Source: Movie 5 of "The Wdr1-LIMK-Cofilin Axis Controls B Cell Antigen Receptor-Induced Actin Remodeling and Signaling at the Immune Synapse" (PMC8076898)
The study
The authors deplete or inhibit the actin-severing protein cofilin and its regulators (Wdr1, LIMK, Cotl1) in mouse B cells, and test what they do in actin organisation, cell spreading and B cell receptor signalling. LIMK is a kinase that phosphorylates cofilin and keeps it from binding actin filaments.

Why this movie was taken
It is the drug-treated member of a pair; the matching control is a DMSO-treated cell in a separate movie. A20 mouse B-lymphoma cells expressing F-tractin-GFP, which binds filamentous actin (shown in grey; brighter means more labelled F-actin near the glass), were pre-treated for 1 h with 50 µM of the LIMK inhibitor LIMKi3, then added to a coverslip coated with anti-IgG, which engages the B cell receptor. Single panel: TIRF view of the contact between cell and coverslip. Images were taken every 1 s for 10 min at 37°C; the printed clock (min:s) runs from 00:00 to 10:00. About half the frames in the file appear to be repeats. Scale bar 5 µm.

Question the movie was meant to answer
In a B cell treated with a LIMK inhibitor, how do the contact area, the cell edge and the F-actin, especially at the periphery, behave over time on anti-IgG?

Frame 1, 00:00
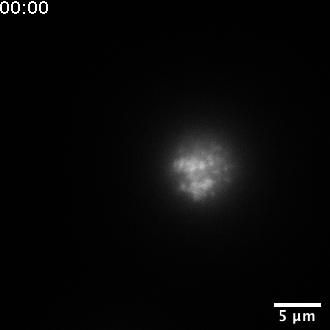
This A20 B cell has just begun to press its cortex against anti-IgG, which clusters its B cell receptors as an antigen-bearing surface would. In untreated B cells, receptor signalling is known to drive Rac- and Arp2/3-dependent branched actin growth at the contact edge. The cell spreads as a lamellipodium, while a ring of dendritic actin flows inward, the centre clears of F-actin and receptor microclusters are gathered. This needs turnover: cofilin severs old filaments, freeing monomers and making new ends, and LIMK restrains it by phosphorylation. With LIMK inhibited for an hour, more cofilin should be active, so the experiment asks whether the cell can still build and stabilise a peripheral network when severing is less restrained.

For now the cell touches the glass over only about 6 µm, probably less than its full width. F-tractin-GFP marks F-actin in two uneven, lumpy patches with a dimmer flank on one side, which fits a ruffled or microvillus-bearing cortex landing at several points. The surrounding haze is probably cell body not yet close to the glass. The cell has no continuous peripheral ring, lamellipodium or cleared centre yet; at this early stage that cannot be blamed on the drug.

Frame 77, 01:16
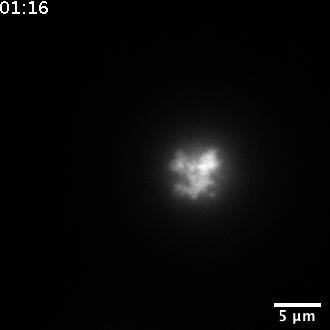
The cell is consolidating its foothold on anti-IgG rather than spreading. Within about 40 s the dim flank loses its F-actin signal while the two separate patches join into one brighter, lobed network. After that the outline changes little, apart from a lobe beside the lost flank that keeps brightening and a small F-actin punctum persisting just off the opposite edge. The contact shrinks slightly, from about 6 to just over 5 µm.

Receptor-driven actin assembly at the sites that engaged first would explain the brightening, though membrane settling closer to the glass would do the same in TIRF. The lost flank may have disassembled its actin, been pulled inward, or lifted off; F-tractin alone cannot separate these.

The edge pushes out only as short, local lobes with notches between them, and the centre stays filled. Extra cofilin activity could be breaking down peripheral branches before they join into a lamellipodium, but slow early engagement remains possible.

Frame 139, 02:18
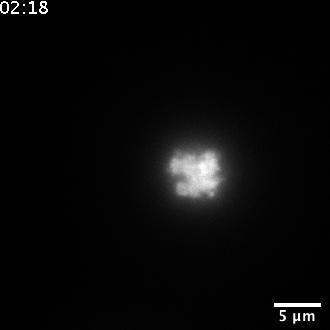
The cell is now filling in its contact rather than enlarging it. F-actin spreads into the gaps between the first footholds. A short finger pushes out toward the flank between about 01:36 and 01:48, then broadens until it joins the bright lobe beside it. The notch between the two oldest lobes fills over the last 30 s, and the outlying punctum grows and becomes attached to the main network, so it was probably an early separate foothold. One deep indentation persists on the opposite side.

Receptors engaging fresh anti-IgG in these gaps probably trigger local actin assembly, while the membrane zips down between anchored points; F-tractin in TIRF would brighten either way. Assembly therefore still works with LIMK inhibited. Yet the contact remains about 5 µm across, with a ragged edge, no peripheral ring and an F-actin-filled centre. That fits a poorly sustained outward push, though one cell without its DMSO control cannot show that extra cofilin activity is the cause.

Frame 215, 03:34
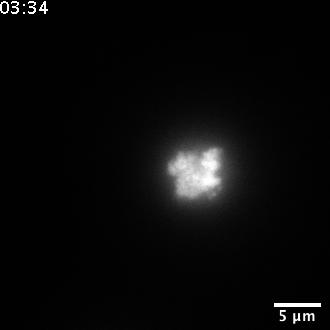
The cell is now remodelling its F-actin in place: it gains network in one part of the contact while thinning it in another, with little net spreading. The persistent indentation fills between about 02:44 and 02:56, probably as membrane there reaches anti-IgG and receptors trigger new assembly. After about 03:08 a corner lobe extends by a few tenths of a micrometre, while F-actin dims beside it and a cleft opens inward from the edge. Two dense foci brighten along that lobe's flank, and the neighbouring corner, where the former outlying punctum had joined, is left as faint specks.

Gain and loss within tens of seconds, micrometres apart, point to active turnover. Cofilin severing could thin the cleft and recycle monomers to the foci, but myosin-driven gathering of filaments or local membrane lift-off would look similar. The dimming reaches in from the edge, so it is not the central clearing of a maturing synapse. The contact remains 5–6 µm across, without a continuous peripheral ring.

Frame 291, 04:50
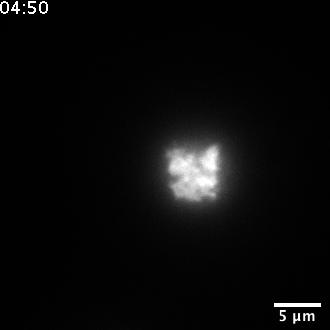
The cell keeps rebuilding its edge piece by piece, and the pushes still do not merge into a lamellipodium. The corner reduced to specks refills with F-actin between about 03:48 and 04:00, so its loss was reversible. By 04:50 it has thinned again to a short finger beside a notch. Around 04:00 the neighbouring corner also pushes outward, leaving a cleft on that flank where the edge has not advanced. The long corner lobe tapers to a point, and a dim fringe appears at the corner across the older cleft by 04:50.

Loss and recovery within a minute suggests that receptors there can restart assembly, though membrane lifting and resettling would look the same. The protrusions probably fail to persist because branches are dismantled before neighbouring lobes join, as excess cofilin severing would predict; patchy adhesion could also do this. The contact lengthens only slightly, to about 6 µm, and its interior remains F-actin-rich without a peripheral ring.

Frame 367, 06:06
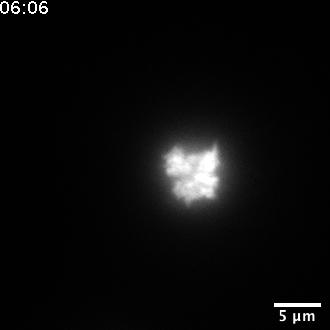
The cell now probes beyond its contact with narrow spikes and concentrates F-actin behind one flank, while its contact area holds steady. A thin process extends from one corner at about 05:28 and is largely gone by 05:52. Another emerges from a second edge at about 05:46 and persists to 06:06. The long corner lobe also sharpens to a fine tip. Each spike reaches less than 1 µm. They resemble filopodia, so bundled filaments may be pushing where branched actin fails to hold a broad front, but retraction fibres or ruffles touching the glass could look similar.

The thinned corner refills by about 05:08, dims again around 05:24 and recovers by 05:40, again showing that its loss is reversible. As it dims, the focus beside it brightens and stretches inward as a band across the contact, so filaments may be shifting between the two; a dimmer gap still separates this focus from the one above it. On the opposite flank the cleft looks deeper as the lobe below it withdraws about 0.3 µm and the lobe above it advances by about as much. Local assembly is therefore offset by loss elsewhere, consistent with high cofilin-driven turnover but also with contraction or lift-off. The contact is just over 6 µm across, without a peripheral ring or cleared centre.

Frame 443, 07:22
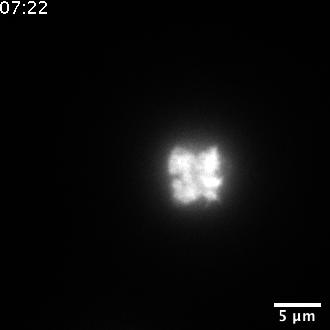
The cell now turns one narrow probe into a short broad advance while its F-actin splits into lobes. The spike on the edge facing away from the long corner lobe blurs by 06:20, but the edge beside it moves out 0.3–0.5 µm and by about 06:52 draws level with its former tip; this rounded bulge still holds at 07:22. A spike can therefore be followed by a wider front here, probably as branched actin fills in beside it or membrane settles around it. Other probes fail: the long corner lobe's fine tip bends outward and shortens from about 06:56, and a new spike juts from the flank beside the brightest F-actin at about 06:30 and is blunt by 06:56.

The two foci on that flank merge by about 06:30, then a notch starts to part them by 07:22. Across the contact, the lobe that had withdrawn below the wide cleft creeps forward again between about 06:20 and 07:00, narrowing the cleft to a notch. The unstable corner thins to a small knob, sends out a thin process at 06:56, refills by about 07:04 and is notched again by 07:22. This repeated cycle favours ongoing assembly and loss, through severing, contraction or membrane lift-off, over failed receptor engagement.

A dimmer band now runs between opposite edge notches, separating two F-actin-rich halves. It is not the rounded central clearing of a mature synapse. The contact area gains less than a tenth, to about 6.5 µm across, without a peripheral ring.

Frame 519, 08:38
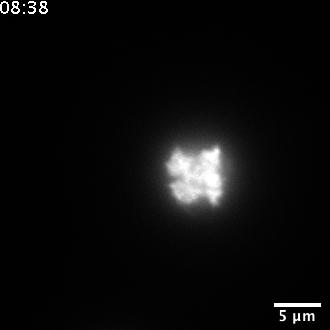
The cell is reconnecting the F-actin lobes that had begun to separate, with almost no further spreading. Around 08:00 F-actin bridges the lower part of the dim band between the two halves, and the link remains at 08:38, so the band was a temporary thinning rather than the start of central clearing. The unstable corner thickens and merges with the bright focus beside it, making that flank nearly continuous. Between about 08:12 and 08:24 the corner pushes out a tapered point, which persists while the notch next to it deepens.

New filaments probably rebuild these links faster than cofilin removes them locally, although myosin-driven gathering or closer membrane contact would also brighten F-tractin. A faint spike on the flank beside the long corner lobe appears by 07:36 and has faded by about 08:12. The opposite flank bulges about 0.2 µm above its persistent cleft. Outward movement in this interval thus stays local and small, with the contact about 6.5 µm across and no peripheral ring, still consistent with poorly stabilised edge actin.

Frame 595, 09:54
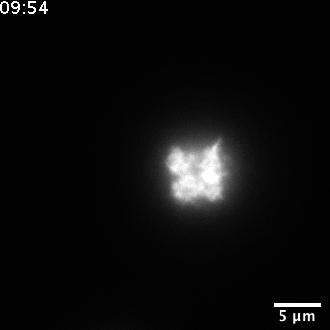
At nearly ten minutes, the cell is still renewing its F-actin, and its local pushes have added up to only a slow, small spread. The long corner lobe lengthens from about 09:00 and narrows into a spike that reaches roughly 0.6 µm beyond its earlier tip by 09:42, then holds at about that length. It resembles a filopodium, where bundled filaments may push or resist severing better than a branched front, although a retraction fibre remains possible. A shorter point also forms on the opposite flank from about 09:06 and has faded by 09:50. The unstable corner loses its tapered point by about 08:52, shrinks to a knob by 09:16, then refills and broadens, repeating its earlier cycle.

F-actin also fills the inner part of the lobe below the wide cleft. The focus on the other flank dims until about 09:20, then becomes compact and brighter, through assembly or myosin-driven gathering. A small area between the upper lobes dims, off-centre and open toward the edge, so it is not synaptic clearing.

The contact is now nearly 7 µm across, and its area is almost 40% above its smallest extent near 02:30, but there is still no peripheral ring. Early slow engagement explains this less well than before: the cell remains engaged and dynamic, yet spreads very little, which is consistent with excess cofilin destabilising edge actin but does not show it.

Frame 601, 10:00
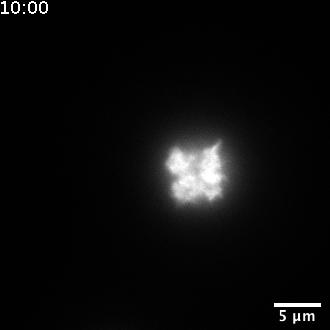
The cell ends the recording on a contact little larger than its first foothold, and the last six seconds bring only slight change. The spike on the long corner lobe persists, about 0.1 µm shorter, so it is at least briefly stable. A faint side process beside the bright focus is clearest at 09:56 and only a stub by 10:00. The focus blends further into the F-actin above it, perhaps through filament exchange with the surrounding network, though changes this small could be membrane moving slightly relative to the glass.

Over ten minutes, this LIMKi3-treated cell kept assembling and losing F-actin on anti-IgG. After first contracting, its contact crept outward from just under 6 to nearly 7 µm across, mostly at the corners, with no sustained lamellipodium around the edge, peripheral ring or cleared centre. The paired DMSO cell began at a similar size, about 7 µm, but spread to about 15 µm with inward-moving F-actin bands and a thinned centre. Assembly was therefore not abolished under the drug; the cell failed to turn local pushes into a lasting front around the whole contact. Excess cofilin severing probably contributes, but weak adhesion, contraction or off-target effects remain possible, and cofilin activity was not measured here. One cell per condition cannot settle it.

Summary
B cell receptors engaging anti-IgG normally trigger branched actin growth that pushes the contact edge outward. Cofilin recycles old filaments, and LIMK restrains it, so LIMKi3 should leave more cofilin active. This treated A20 cell lands at 00:00 on two lumpy F-actin patches within a contact of 6–7 µm. By 01:16 it has joined them into a smaller network, and by 02:18 it has filled gaps between the first footholds. From about 03:00 the cell remodels in place: one corner repeatedly loses and regains F-actin, clefts open and close, and narrow spikes come and go. One spike, at 06:06, is followed by a short bulge of the edge beside it by 06:52. Around 07:22 a dim band divides the F-actin, but the cell has bridged it by 08:38. A longer spike grows after 09:00 and persists to 10:00. F-actin signal near the glass rises by about two thirds from landing, so assembly or closer membrane contact continues. The contact creeps from just under 6 µm across near 02:30 to nearly 7 µm at the end, and local pushes never merge into a lasting front around the cell.

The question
The contact area first shrinks by about a quarter, then grows by almost 40%, ending close to its landing value. In the DMSO movie, a cell that starts at about 7 µm reaches about 15 µm, more than quadrupling its area. The treated cell's edge stays ragged and lobed; the corners gain most, up to about 1 µm, and the flanks gain little. Peripheral F-actin is patchy and short-lived at some corners, and dimmer than the interior on average, so there is neither a continuous ring nor a cleared centre. F-actin bands that move inward in the DMSO cell are not evident here. The frames at 02:18, 06:06, 08:38 and 10:00 show this; 00:00 gives the starting size.

The movie clearly describes this one cell's behaviour, and the pair shows a large difference in spreading, but neither shows why. Poor spreading fits excess cofilin severing: in T cells, losing Cotl1, which shields F-actin from cofilin, also impairs spreading and lamellipodia (PMC3890291). Weak adhesion or contraction remain possible, and so do off-target effects at 50 µM, although LIMKi3 profiles as a selective LIMK inhibitor (PMC9619402). Measurements across many cells and phospho-cofilin levels are needed.

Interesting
The cell gains F-actin signal with little gain in area (00:00 versus 06:06). Assembly may be only weakly coupled to edge advance, or membrane may simply settle closer. I am confident of the brightening, not its cause. Imaging F-tractin with a membrane marker, plus labelled actin monomers, would separate these.

One corner empties and refills repeatedly, with refills near 04:00, 05:08, 05:40 and 07:04 and again after 09:16. This could be an excitable cycle of Arp2/3-driven assembly and disassembly, or membrane lifting and resettling. The recurrence is fairly sure, but the intervals are irregular and show no steady rhythm. Interference reflection imaging, and Arp2/3 or myosin inhibition, would test it.

Spikes return at favoured sites: the tip of the long corner lobe (06:06, 09:42–10:00) and the flank beside the bright focus (about 06:32, 09:52). A20 cells lacking Arp2/3 activity also spread poorly with filopodia-like fibres (PMC6591008), so spikes may be what remains when branched actin is weak. Bundled filaments may also resist cofilin better, or the tips may mark firm adhesion. I am moderately sure the sites are favoured and unsure these are filopodia. Imaging fascin or formins alongside receptor microclusters and integrins would help.

